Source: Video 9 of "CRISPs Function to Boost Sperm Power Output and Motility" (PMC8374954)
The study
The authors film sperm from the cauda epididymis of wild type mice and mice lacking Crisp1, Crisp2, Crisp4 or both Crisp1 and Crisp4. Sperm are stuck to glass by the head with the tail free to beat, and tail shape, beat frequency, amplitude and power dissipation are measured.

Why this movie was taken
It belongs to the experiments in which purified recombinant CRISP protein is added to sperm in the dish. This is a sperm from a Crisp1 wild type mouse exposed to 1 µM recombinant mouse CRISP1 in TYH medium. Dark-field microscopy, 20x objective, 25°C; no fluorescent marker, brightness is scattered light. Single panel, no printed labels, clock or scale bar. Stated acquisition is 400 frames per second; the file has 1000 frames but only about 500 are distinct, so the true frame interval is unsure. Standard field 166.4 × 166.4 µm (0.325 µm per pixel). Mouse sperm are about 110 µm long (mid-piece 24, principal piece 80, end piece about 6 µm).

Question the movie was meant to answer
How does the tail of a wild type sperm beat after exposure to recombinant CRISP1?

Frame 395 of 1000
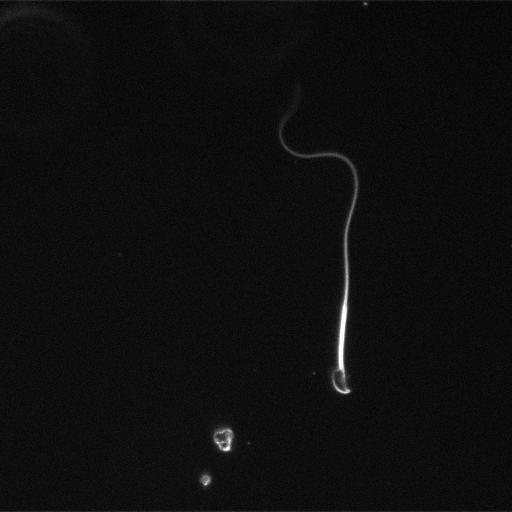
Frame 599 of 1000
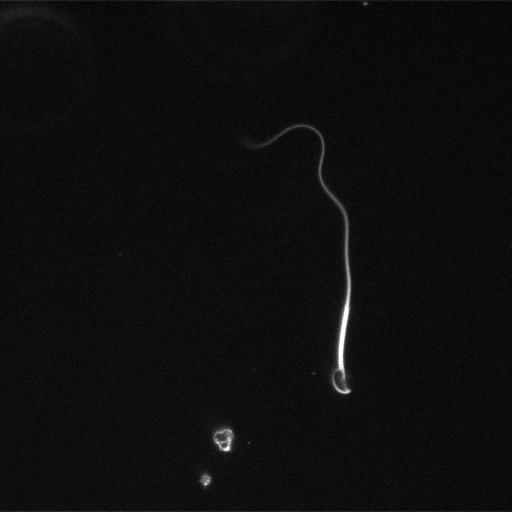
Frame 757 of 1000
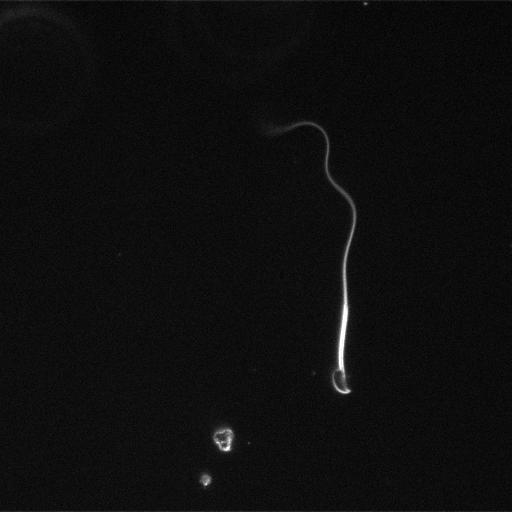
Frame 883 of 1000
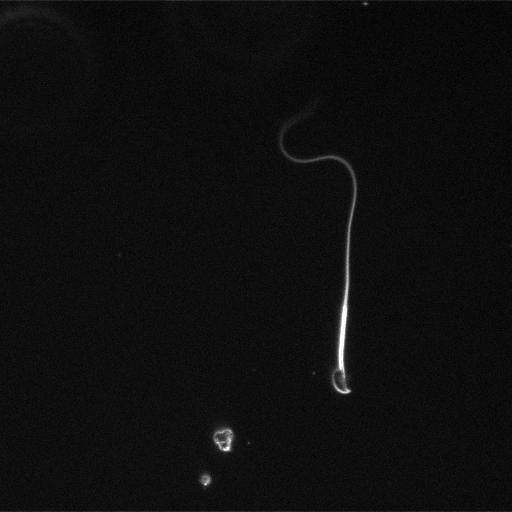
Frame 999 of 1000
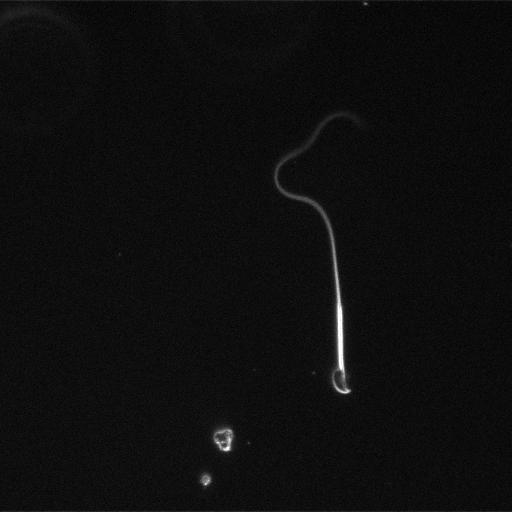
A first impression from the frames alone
One strong basal swing meets a train of small ripples instead of one large hook-side bend. Seen: about 12 to 18 frames after other away-swings (frames 115, 257, 628), the tail beyond the main bend carries one large hook-side bulge. At frame 713 the mid-piece leans away just as strongly, but the distal tail slants toward the hook side as a nearly straight line broken by about three small ripples, roughly 20 µm apart. By frame 742 the tail again looks almost the same as at frame 656. Inference: the overall counter-slant is still there but no longer forms one sharp bend. The slow slant may be a passive response to basal shear, with the ripples an active rhythm on top of it. The notes mention the ripples but not this natural separation of the two. In the kymograph, the swing near frame 695 also looks steeper and thicker than most.

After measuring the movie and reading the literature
Sperm tail beats slow near head, fast beyond
In one filmed sperm the base of the tail swings slowly while the outer part also ripples about three times faster without staying in step, and the odd-looking beat is the one in which the ripples were shortest.

A mouse sperm glued by its head normally sends one bend after another down its tail. In this cell most swings of the base away from the hook meet one large opposite bend farther out. At frame 713 the outer tail instead leans toward the hook side as a nearly straight line carrying about three ripples, roughly 22 um long. Traced in every kept frame, the event is real: six alternating bends between 45 and 102 um, the most of 14 swings, with the shortest wavelength and smallest hook-side angle but an ordinary slow slant. It is an extreme, not unique: four other swings show five bends. The base swings far but turns marginally slower than in any other beat, contrary to the kymograph impression.

What describes it is a second rhythm. The whole tail carries a slow beat, 13.8 cycles per movie; from 35-40 um outward about 46 cycles join it. The ratio is 3.3, between 2.2 and 4.1 fast waves fall in each slow beat, and 1:3 locking is no better than in shifted data. Yet the rhythms are coupled: the fast rate changes with basal phase, its phase is weakly clustered near the tip, and deeper away-swings carry smaller ripples (rho -0.60). That last result contradicts the first reader's expectation that the fast part varies independently. Around frame 695 the fast rate was at its highest, and the ripple train followed.

The slow slant does scale with swing depth, as the first reader predicted: rho 0.85 here (n 13) and 0.70 in Video 10 (n 14). But deeper swings also last longer, so cause is not separated. A passive slant is doubtful because slow bending grows nearly fourfold along the tail and travels about as fast as the ripples; no mechanical model was fitted. What drives either rhythm is untested.

The two-rhythm beat is present in 2 of 5 cells traced: this one and Video 10, both wild type plus protein. It is absent in two untreated wild type cells and one knockout plus protein. These are single chosen cells in different formats, so a protein effect cannot be judged.

The paper gives one primary frequency per sperm and sees no effect of protein on wild type; Figure 6A shows regular loops, and Supplementary Figure 6 has no bar for this condition. Multiple-frequency beats are known in adhered human sperm, mostly after a drug (PMC4448887). I score this a new case of a known kind. Tracing the deposited raw movies of treated and untreated wild type sperm would settle how common it is.

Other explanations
1. Fast wave is a harmonic of one uneven beat: against, ratio 3.3-3.4 and varying wave count; Video 3 shows a true harmonic (27.0 and 54.0). For: 30.4-cycle line, sidebands, weak 1:2 and 1:4 locking and weak phase clustering at 75-85 um. 15%. 2. One oscillator whose rate and wavelength jitter from beat to beat: partly true, since fast intervals vary (CV 0.20); does not explain separate frequencies at base and outer tail. 10%. 3. Slow slant is a passive response to basal shear (first reader): for, it scales with swing depth; against, 13.8-cycle curvature rises from 0.015 (10 um) to 0.055 per um (100 um), after a dip to 0.014 at 40 um, and travels at 1.45-1.5 um per frame, near the ripples' 1.5-1.7. No elastic model was fitted, so not excluded. 20%. 4. Out-of-plane bend: tail continuous; 5%. 5. Weak basal swing: depth 49 deg, but lowest speed; 10% as a contributor. 6. Splice or lost frames: sequence smooth, frame differences uniform; 2%. 7. Protein effect: both two-rhythm cells are wild type + protein (2 of 2), neither untreated wild type is (0 of 2), knockout + protein is not (0 of 1); single chosen cells, and the untreated movies are 320x240. Cannot tell.

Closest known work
Nearest: PMC4448887 (opened by passages): adhered human sperm; after 4-aminopyridine 13 of 34 show multiple-frequency beats, slow mode below the former frequency; 1 of 10 mock-perfused cells too. Same: tethered cells, several peaks in curvature spectra, slow mode with larger bends. Differs: human, mostly drug-induced; passages read report no fast rhythm confined to the outer tail and no phase or depth test per beat. PMC5680276 (opened by passages): tethered human sperm, fundamental plus exact second harmonic; here the ratio is not whole. PMC8159377 (opened by passages): same mouse assay; large cycle-time variability, no second rhythm in the passages read. PMC4354980 (abstract only): free mouse sperm, asymmetric beat and rolling. Left as new: mouse cells, 2 of 5, fast rhythm starting at 35-40 um at 3.3-3.4 times the base, and the ripple-train beat.

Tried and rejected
First two tracings started inside the head and failed; repaired. Faster base at 695: rejected. Exact third harmonic: not supported. Uniqueness of frame 713: rejected, it is the extreme of a graded series. Independence of the fast component: rejected for away-swings here; my first draft gave this correlation without its inverse direction. Per-frame wavelengths near 11-12 um come from noisy dim tips; not used. Hertz values not given: cycles per file at stated frequencies imply different frame intervals between movies. Video 1 trace has artefacts near the base (5 short frames); only its outer tail was used, and its POD figures were not.

